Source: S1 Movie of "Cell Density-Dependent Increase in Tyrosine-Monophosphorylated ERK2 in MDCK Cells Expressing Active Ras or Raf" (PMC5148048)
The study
The authors use MDCK (canine kidney epithelial) cells carrying a FRET biosensor for ERK activity and an inducible oncogene (active HRas, NRas, KRas or BRaf), and ask how cell density and oncogene expression relate to ERK activity.

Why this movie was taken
It shows the KRasG12V line before induction: no 4OHT was given, so the cells should carry the floxed tdTomato cassette without expressing the oncogene. Left panels: transmitted-light view. Right panels: FRET/CFP ratio of the nuclear sensor EKAREV-NLS, in eight colours from blue (low ratio, low ERK activity) to red (high ratio, high ERK activity); colour brightness follows mean FRET and CFP intensity. The top row is sparse and the bottom row dense; the panels are not labelled, but the text gives 0.5×10^4 and 4×10^4 cells/cm2 for this experiment. The printed clock runs from 0 to 450 min over 46 frames, about 10 min apart. A white scale bar is shown; its length is not stated.

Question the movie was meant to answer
Before oncogene induction, what is the ERK activity of individual cells over time at low and at high cell density?

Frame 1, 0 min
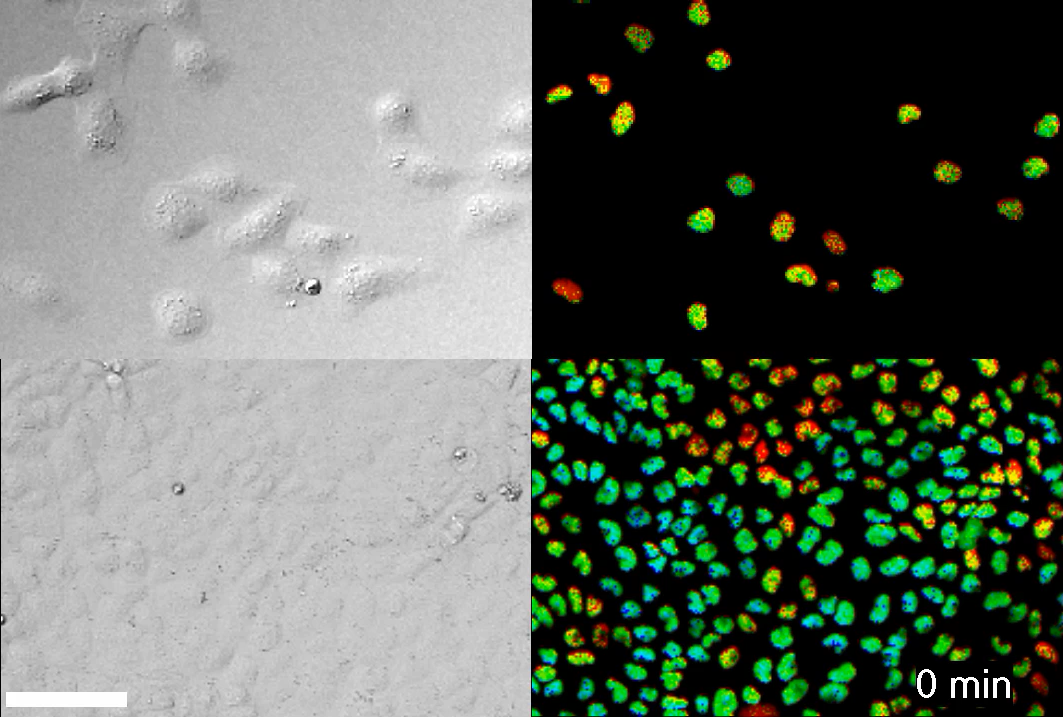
These are MDCK cells, kidney epithelial cells that crawl and spread when sparse and join into a continuous sheet when crowded. Growth factor receptors normally drive Ras, Raf, MEK and then ERK, which promotes proliferation and movement. In each nucleus, ERK phosphorylates EKAREV-NLS, the sensor folds and its FRET/CFP ratio rises; phosphatases reverse this, so the ratio follows the balance of the two. Without 4OHT the KRasG12V cassette should remain silent, making this a baseline for how density sets ERK activity.

At low density, the cells are flattened, in loose groups or alone, with much free substrate. Most of their nuclei have intermediate to high ratios, though neighbours differ. At high density the cells form a nearly continuous sheet, and most nuclei report low to intermediate activity. Crowding therefore seems to go with lower ERK activity, but not uniformly: a patch of adjoining cells in the upper part of the sheet is strongly active, with smaller groups and single active cells elsewhere. Such clustering suggests local signalling between neighbours; in other MDCK work, active cells release EGFR ligands that activate ERK next door. One frame cannot distinguish brief pulses or a travelling wave from stable differences between cells. Ratios in the dimmest nuclei are less reliable.

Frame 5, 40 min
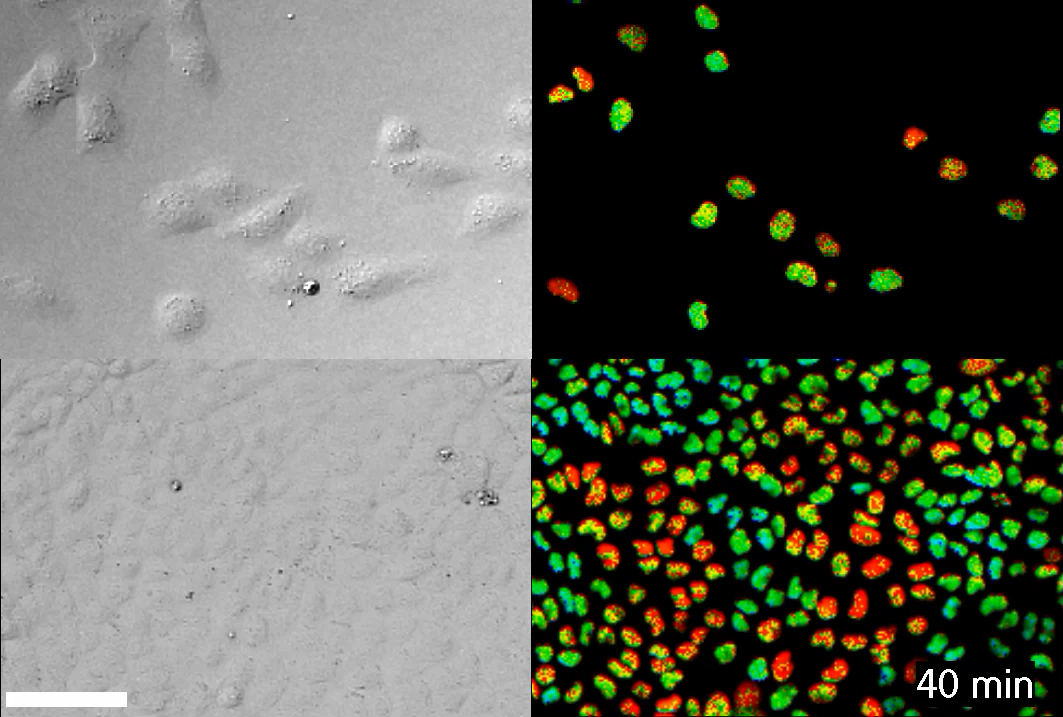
ERK activity is spreading through the dense sheet from cell to cell, so the active patch seen at the start was a passing phase, not a fixed population. Within 10 min an isolated cell below that patch turned on. By 20-40 min activity had extended through the left, central and lower sheet, apparently from several foci, closing in on a shrinking island of quiet cells. Meanwhile many cells of the first patch fell back to intermediate or low ratios. Nuclei barely shift, so the signal moves, not the cells. Rises beside declines argue against a uniform stimulus and fit relayed EGFR-ligand release followed by negative feedback, though neither is measured here.

Broad, dim nuclei at the lower and upper edges show mixed to high ratios. They are probably mitotic: in MDCK cells EKAREV also responds to CDK1 and rises at mitosis even when MEK is inhibited (PMC8548211).

Sparse cells change more individually: one at the edge of a loose group rises within 10 min and stays high, a neighbouring pair dips and recovers, a few decline, and the lone cell apart from the groups stays high throughout. The sheet's typical cell is still less active than the typical sparse cell, but the gap has narrowed.

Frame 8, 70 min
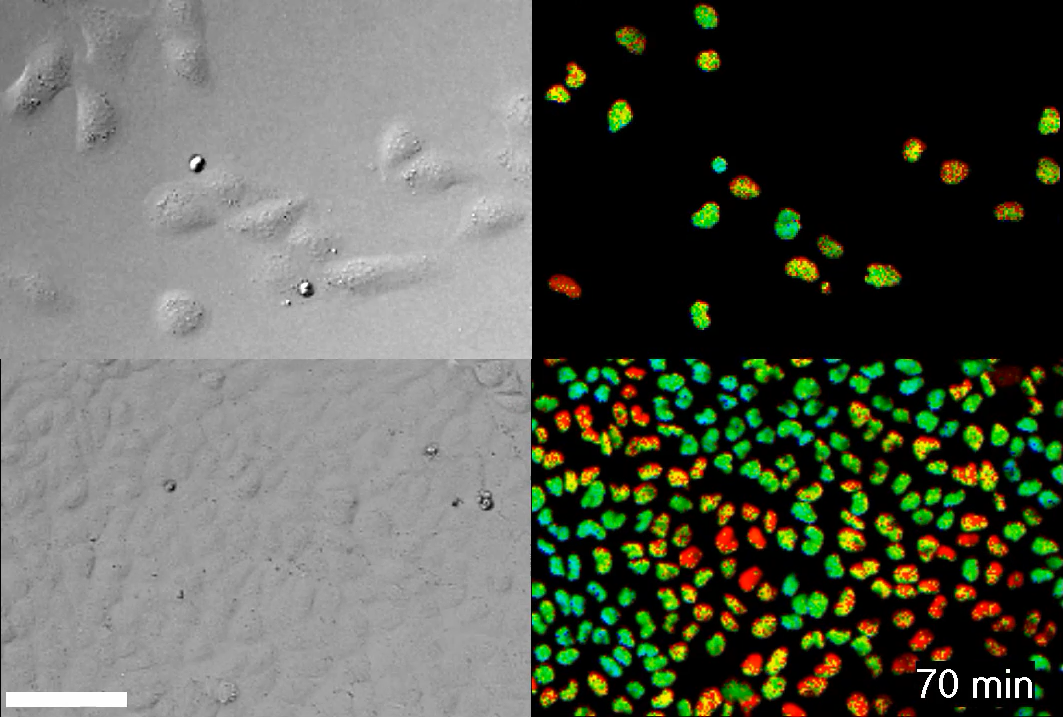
ERK activity keeps moving through the dense sheet, rising at the front and falling behind it. It enters the quiet island mainly from the left, where cells turn strongly active by 60-70 min, and it reaches cells near the right and lower-right edge. The lower-left region and cells bordering the island's right side fall back, giving active periods of only tens of minutes for many cells. This fits local relay with delayed shutoff, but a few cells low in the island remain low beside active neighbours, so a neighbour's activity does not guarantee a response. Quiet cells at the upper left also activate, either by spread from below or from a new focus.

At the lower edge, one broad nucleus gives way to two small, low-ratio nuclei by 50-60 min, and its neighbour drops from high to low between 60 and 70. Mitotic exit, with loss of CDK1 activity, explains these falls better than a passing wave.

Sparse cells still change without a common front: two rise, one drops to low activity by 60 min and stays there, the group-edge cell that rose earlier eases, and the lone cell remains high. A refractile, rounded cell with a low ratio appears at 60 min and shifts by 70, so it is probably loosely attached or floating.

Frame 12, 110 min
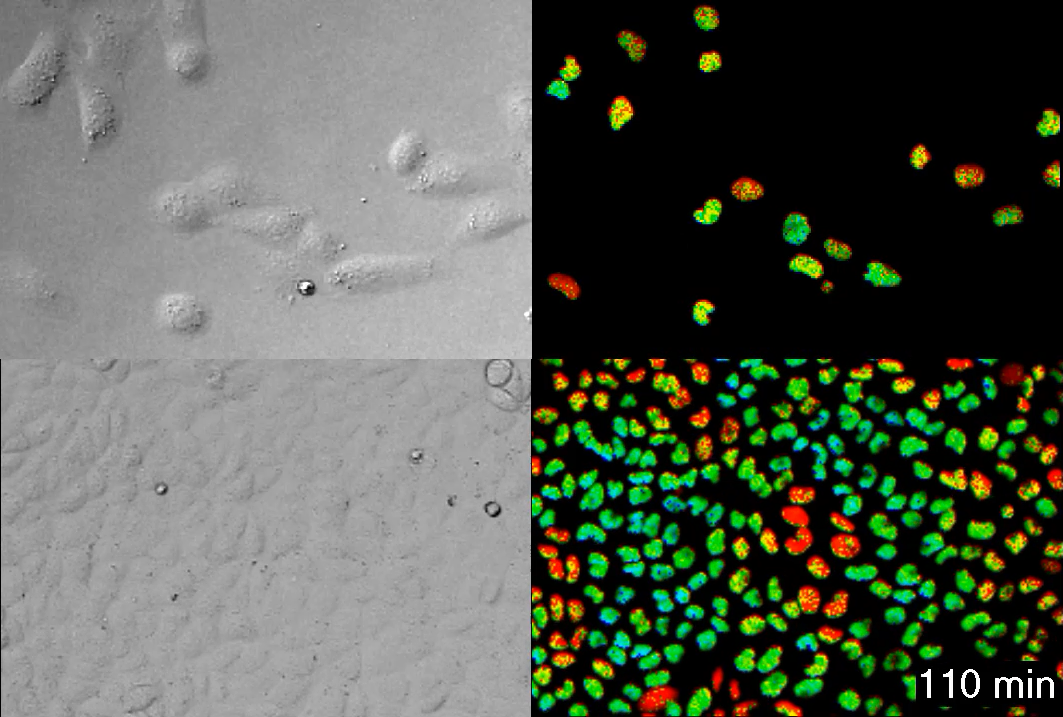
The dense sheet is mostly quieting behind its wave, leaving a narrow active front that still advances cell by cell. In the centre, activity moves on into the remaining quiet cells: one switches from low to strongly active between 80 and 90 min, and its neighbour follows at 100. The low holdouts noted at 70 min also begin to fire, so at least some were delayed rather than unresponsive. Behind the front, and across much of the right and lower-right sheet, cells drop to low or intermediate ratios, as expected if negative feedback or phosphatases end each pulse.

Cells along the lower-left edge, quiet at 70 min, become active by 90-110, probably a new wave entering from outside the view. In the upper left, activity shifts toward the top edge as its earlier cells quiet.

Two nuclei behave differently: one near the upper right stays broad and dim as its cell rounds up by 90 min, and one at the lower edge turns broad and high at 90. Both are probably in mitosis, with CDK1 raising the ratio.

Sparse cells show no such front: the lone cell stays high, the low one stays low, two others decline and one rises. The rounded cell drifts away and is gone by 110 min, confirming that it was floating.

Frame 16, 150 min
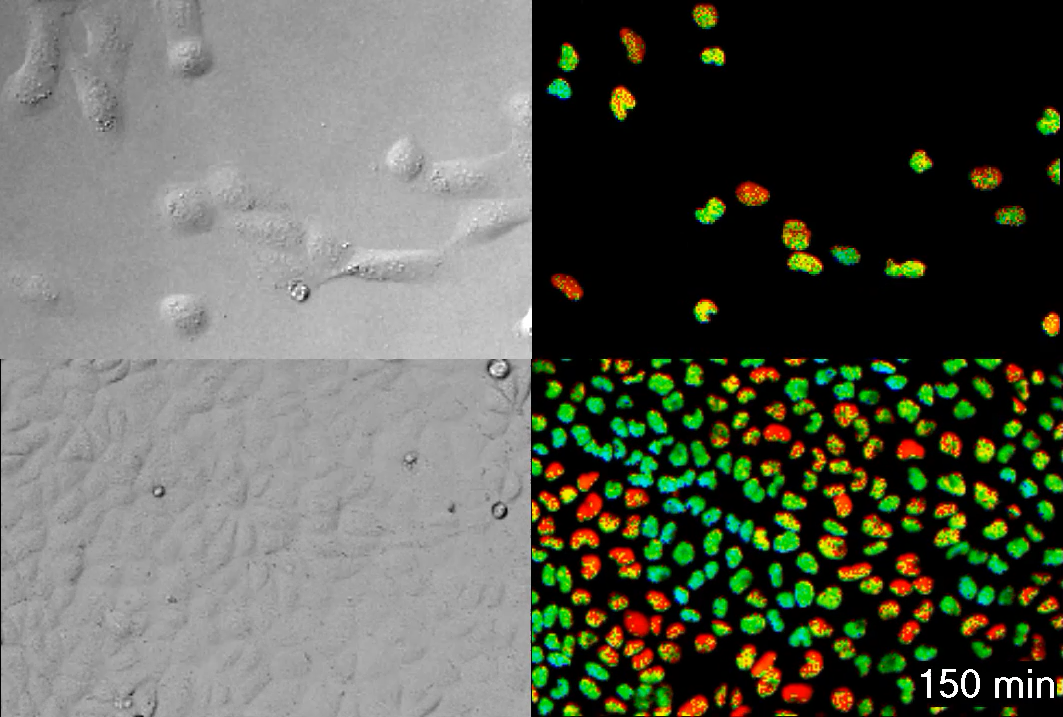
The dense sheet is entering another round of ERK activity, so the quieting at 110 min was a lull rather than a return to rest. The narrow central front widens as cells on its right switch on from 120 min. Upper-central cells follow at 130-150 min, while the cells that led at 110 min fall to intermediate or low ratios. Much of this newly active territory was quiet at 110 min, and parts had been active before, so cells probably recover within tens of minutes to about two hours.

The active band on the left moves inward as cells near the lower-left edge quiet behind it, supporting an incoming wave. Cells along the upper-left edge also quiet. Local relay followed by negative feedback and recovery still fits, though the ligand remains unseen.

The broad lower-edge nucleus, high since 90 min, gives way to two low-ratio nuclei at 140-150, so that high ratio was probably mitotic. A lower-left nucleus turns broad and dim at 130 and stays high, probably entering mitosis.

Sparse cells still change individually: in one small group, a low cell rises strongly while its neighbour falls to low, and the lone cell stays high. Contact alone therefore does not synchronise them. An elongated cell begins to pull away from a thin tail at 140 min as its ratio rises from low.

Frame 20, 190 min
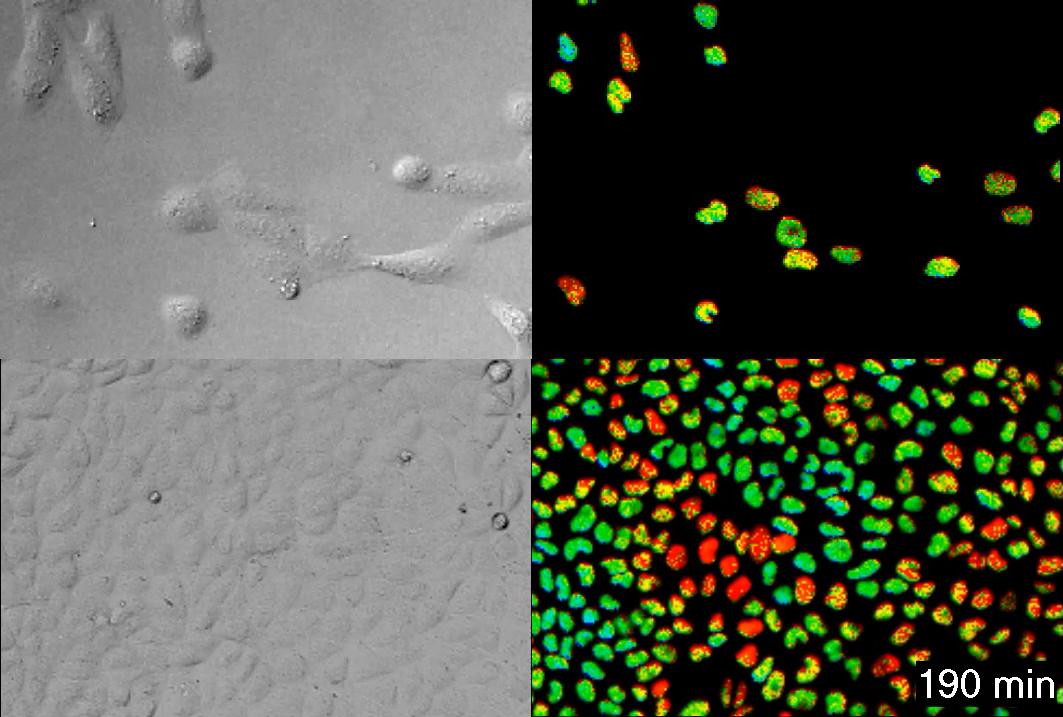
The wave from the left is now crossing the middle of the dense sheet. Between 150 and 190 min its front reaches central cells that were quiet, roughly one cell further every 10 min, while many cells nearer the left edge fall to low or intermediate ERK activity. The second front continues toward the right edge, where quiet cells switch on as the centre-right goes quiet. Each cell still seems to relay the signal and then shut off. A separate cluster lights up near the top from 170 min.

Mitosis adds changes of its own. The broad lower-left nucleus gives way to two low-ratio nuclei at 180 min. A large central nucleus turns high, broad and dimmer at 170 among quiet cells, so it is probably mitotic too. One daughter of the earlier lower-edge division becomes strongly active by 170-180, suggesting that ERK can fire within 30-40 min of division.

Sparse cells mostly decline individually; the lone cell remains high. A rounded, blebbing cell entering from the edge flattens by 190 min while its ratio falls, so it is re-spreading rather than dying. The elongated cell pulls in its body behind its tail as its ratio, rising since 140, peaks at 160 and then eases. Its movement thus accompanies a modest ERK rise, though one cell cannot link the two.

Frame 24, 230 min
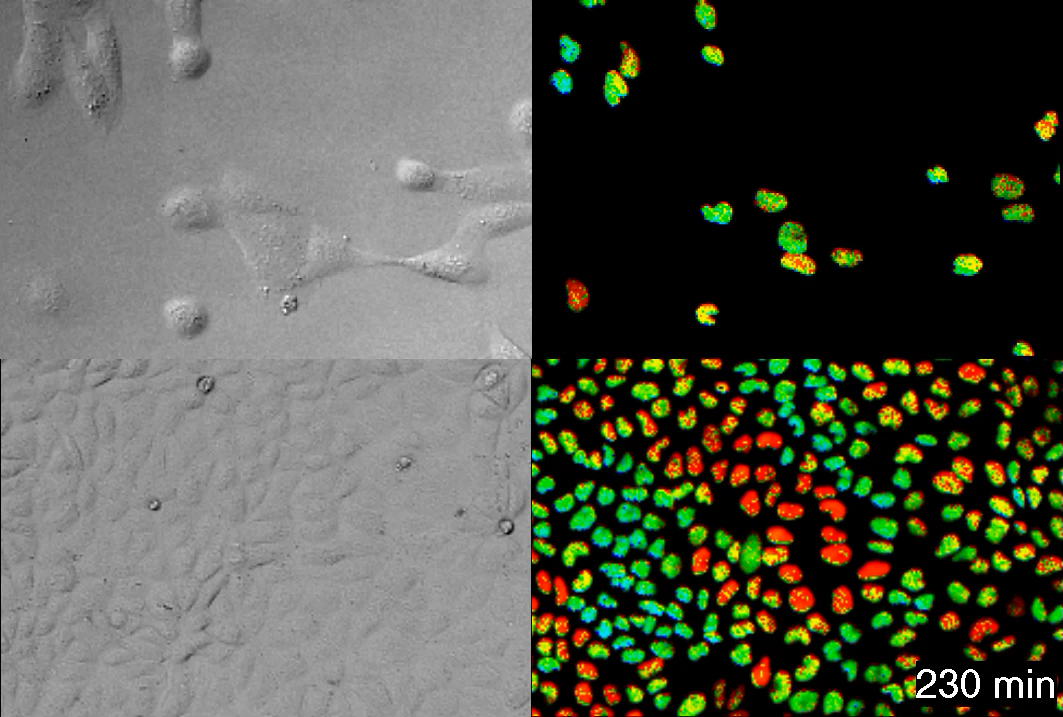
The wave keeps sweeping across the dense sheet, relayed through about three more cells to the right of its front. Quiet centre-right cells switch on within 10-20 min, including an elongated one by 210 min, before some of its neighbours. A second arm of the front moves up from the centre. Cells left of the front return to low ratios, and an upper-central band remains quiet ahead of it.

At the lower-left edge, cells that were low at 190 min are strongly active by 230. Because that edge also fired at 90-110 min, this supports repeated waves entering after about two hours of recovery.

The large central nucleus stays high through 220 min, then drops within 10 min. Loss of CDK1 activity at mitotic exit could explain this, but no daughters are visible yet, so a pulse ending remains possible.

Sparse cells mostly drift down, with a few rises and no front; the lone cell stays high. The elongated cell crawls away, stretching its tether to the group; its ratio recovers slightly and stays intermediate, so this stretch of migration brings no sharp ERK pulse.

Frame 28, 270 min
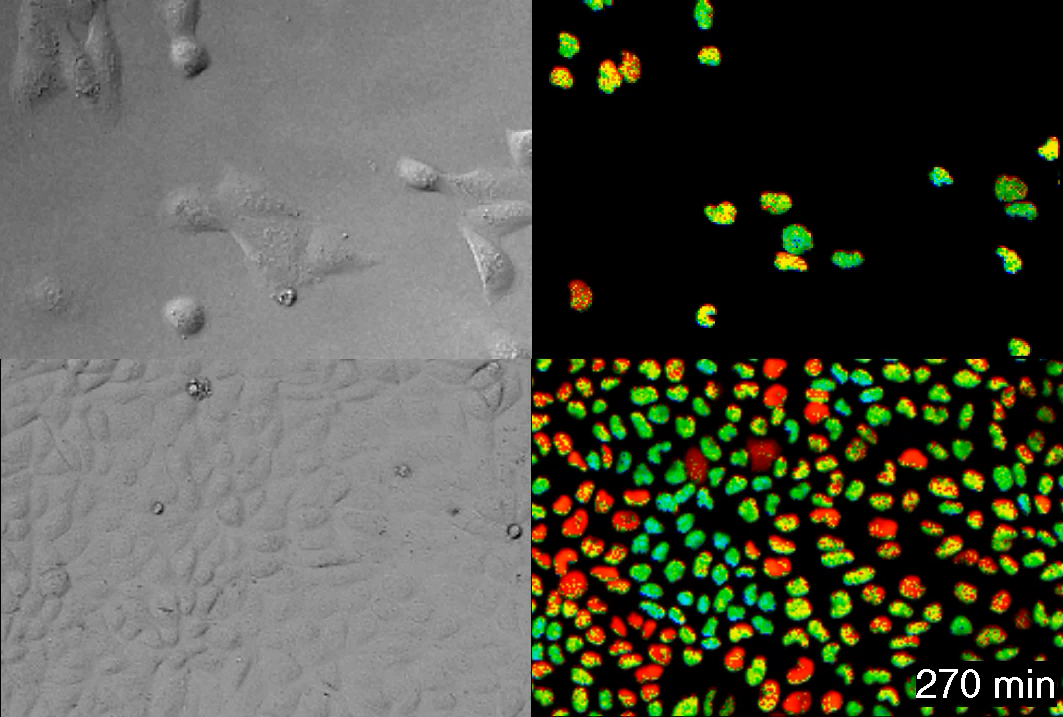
The central wave loses its sharp front, scattering into single active cells on the right as the territory behind it quiets. Some quiet cells ahead reach only intermediate ERK activity, perhaps because they are still recovering or receive less ligand. Meanwhile the next wave moves inward from the left and lower-left edge, leaving a quiet zone between the two. A few cells near the top also switch on by 260-270 min, one after another.

The large central nucleus gives way at 240 min to two small, low-ratio nuclei, strengthening the mitosis reading. One of these daughters turns strongly active by 270 beside quiet cells, so its pulse may be set by division rather than by the wave. On the left, a nucleus turns broad and high by 250 and its cell is round by 270, so a mitotic signal sits inside the incoming wave. Two upper-central nuclei also become broad, dim and high, at 260 and 270 min; CDK1 rather than ERK may raise these ratios.

In the sparse field, one low cell rises by 240-250 min and eases back as its neighbour rises by 270, so short-range relay is possible there. The elongated cell breaks its tether by 250 min, retracts and re-polarises at intermediate ERK activity.

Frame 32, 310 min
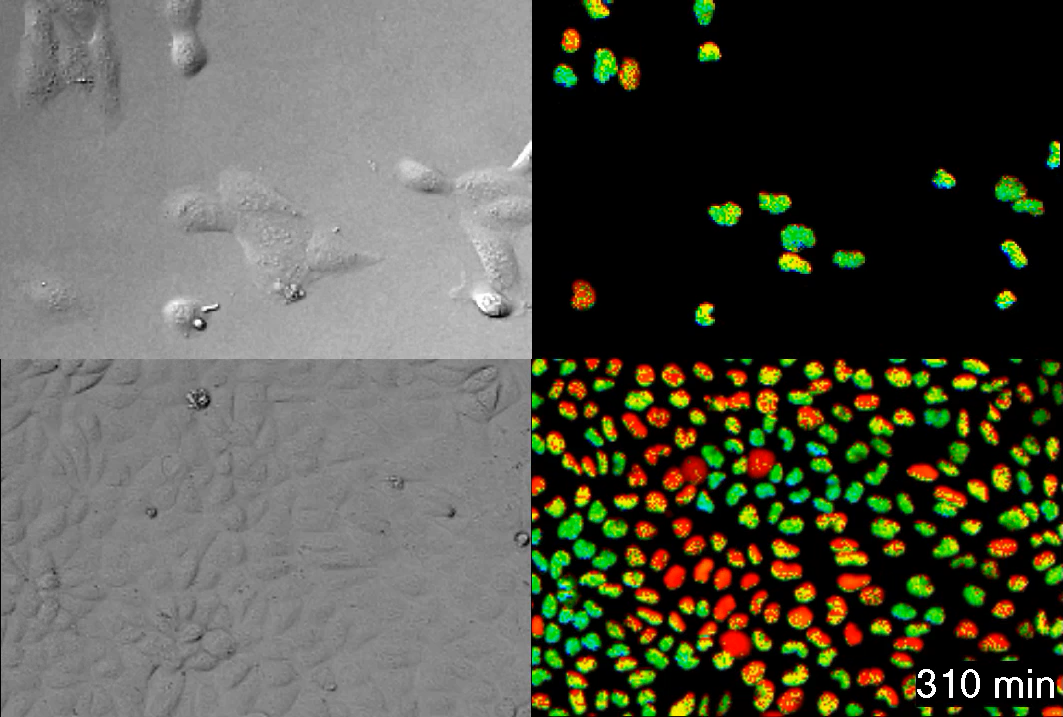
The next ERK wave is re-exciting the centre of the dense sheet, where cells that quieted after the previous front are firing again after about two hours. Its front advances three or four cells inward from the left, filling the quiet central zone by 290-310 min, while the left-edge cells behind it drop low. This recurrence further supports pulses separated by recovery. Right of centre, some low or intermediate cells become strongly active by 310 min. Upper-left cells also rise, but an upper-central band stays quiet.

The rounded left cell divides at 290 min: its high, broad nucleus becomes two low-ratio nuclei within 10 min, as expected when CDK1 activity is lost. The second central daughter becomes active at 290, about 50 min after division and 20 min after its sister. The two broad upper-central nuclei remain high and become rounder, consistent with continuing mitosis. A lower-central nucleus also turns large and uniformly high from 290 min; embedded in the wave, its ERK and mitotic CDK1 signals cannot be separated.

Sparse cells remain asynchronous: in the upper-left group one rises by 310 min as two neighbours fall, while the lone cell stays high. Another cell crawls in from the lower edge, rounds up and reaches a neighbour without an ERK surge.

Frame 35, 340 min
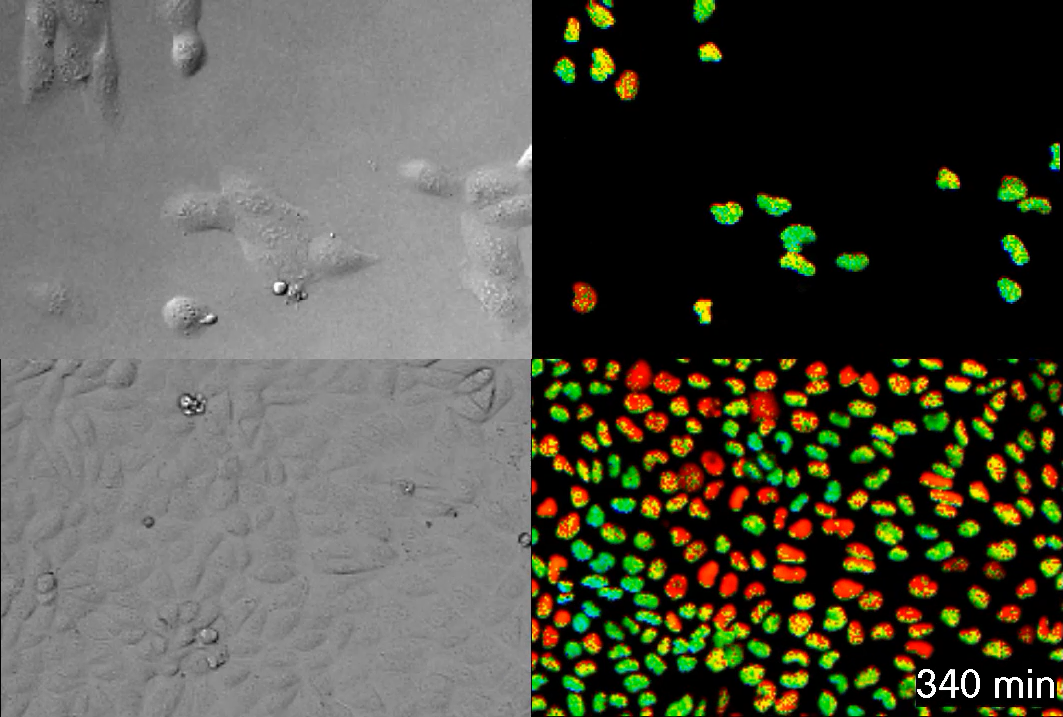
The dense sheet's ERK wave moves up from the centre, switching on cells along the lower border of the upper-central quiet band, while the lower-left territory behind it quiets. At lower right, several low cells become strongly active by 330-340 min, and some left-edge cells fire again, so pulses continue to recur locally.

Mitosis now explains the broad nuclei better than ERK pulses. One upper-central nucleus, high at 310 min, is mixed at 320 and replaced by two small, low-ratio nuclei by 330. The lower-central nucleus drops between 330 and 340 min, as its rounded cell gives way to two rounded bodies, probably daughters. Falling CDK1 activity at mitotic exit would produce such abrupt losses even inside an active wave. The second upper-central nucleus starts to fall at 340. Two more nuclei near the top become broad, dim and high, probably entering mitosis.

Sparse cells remain asynchronous: the lone cell stays high, one upper-left cell rises as its neighbour eases, and the newly arrived cell flattens as its ratio falls.

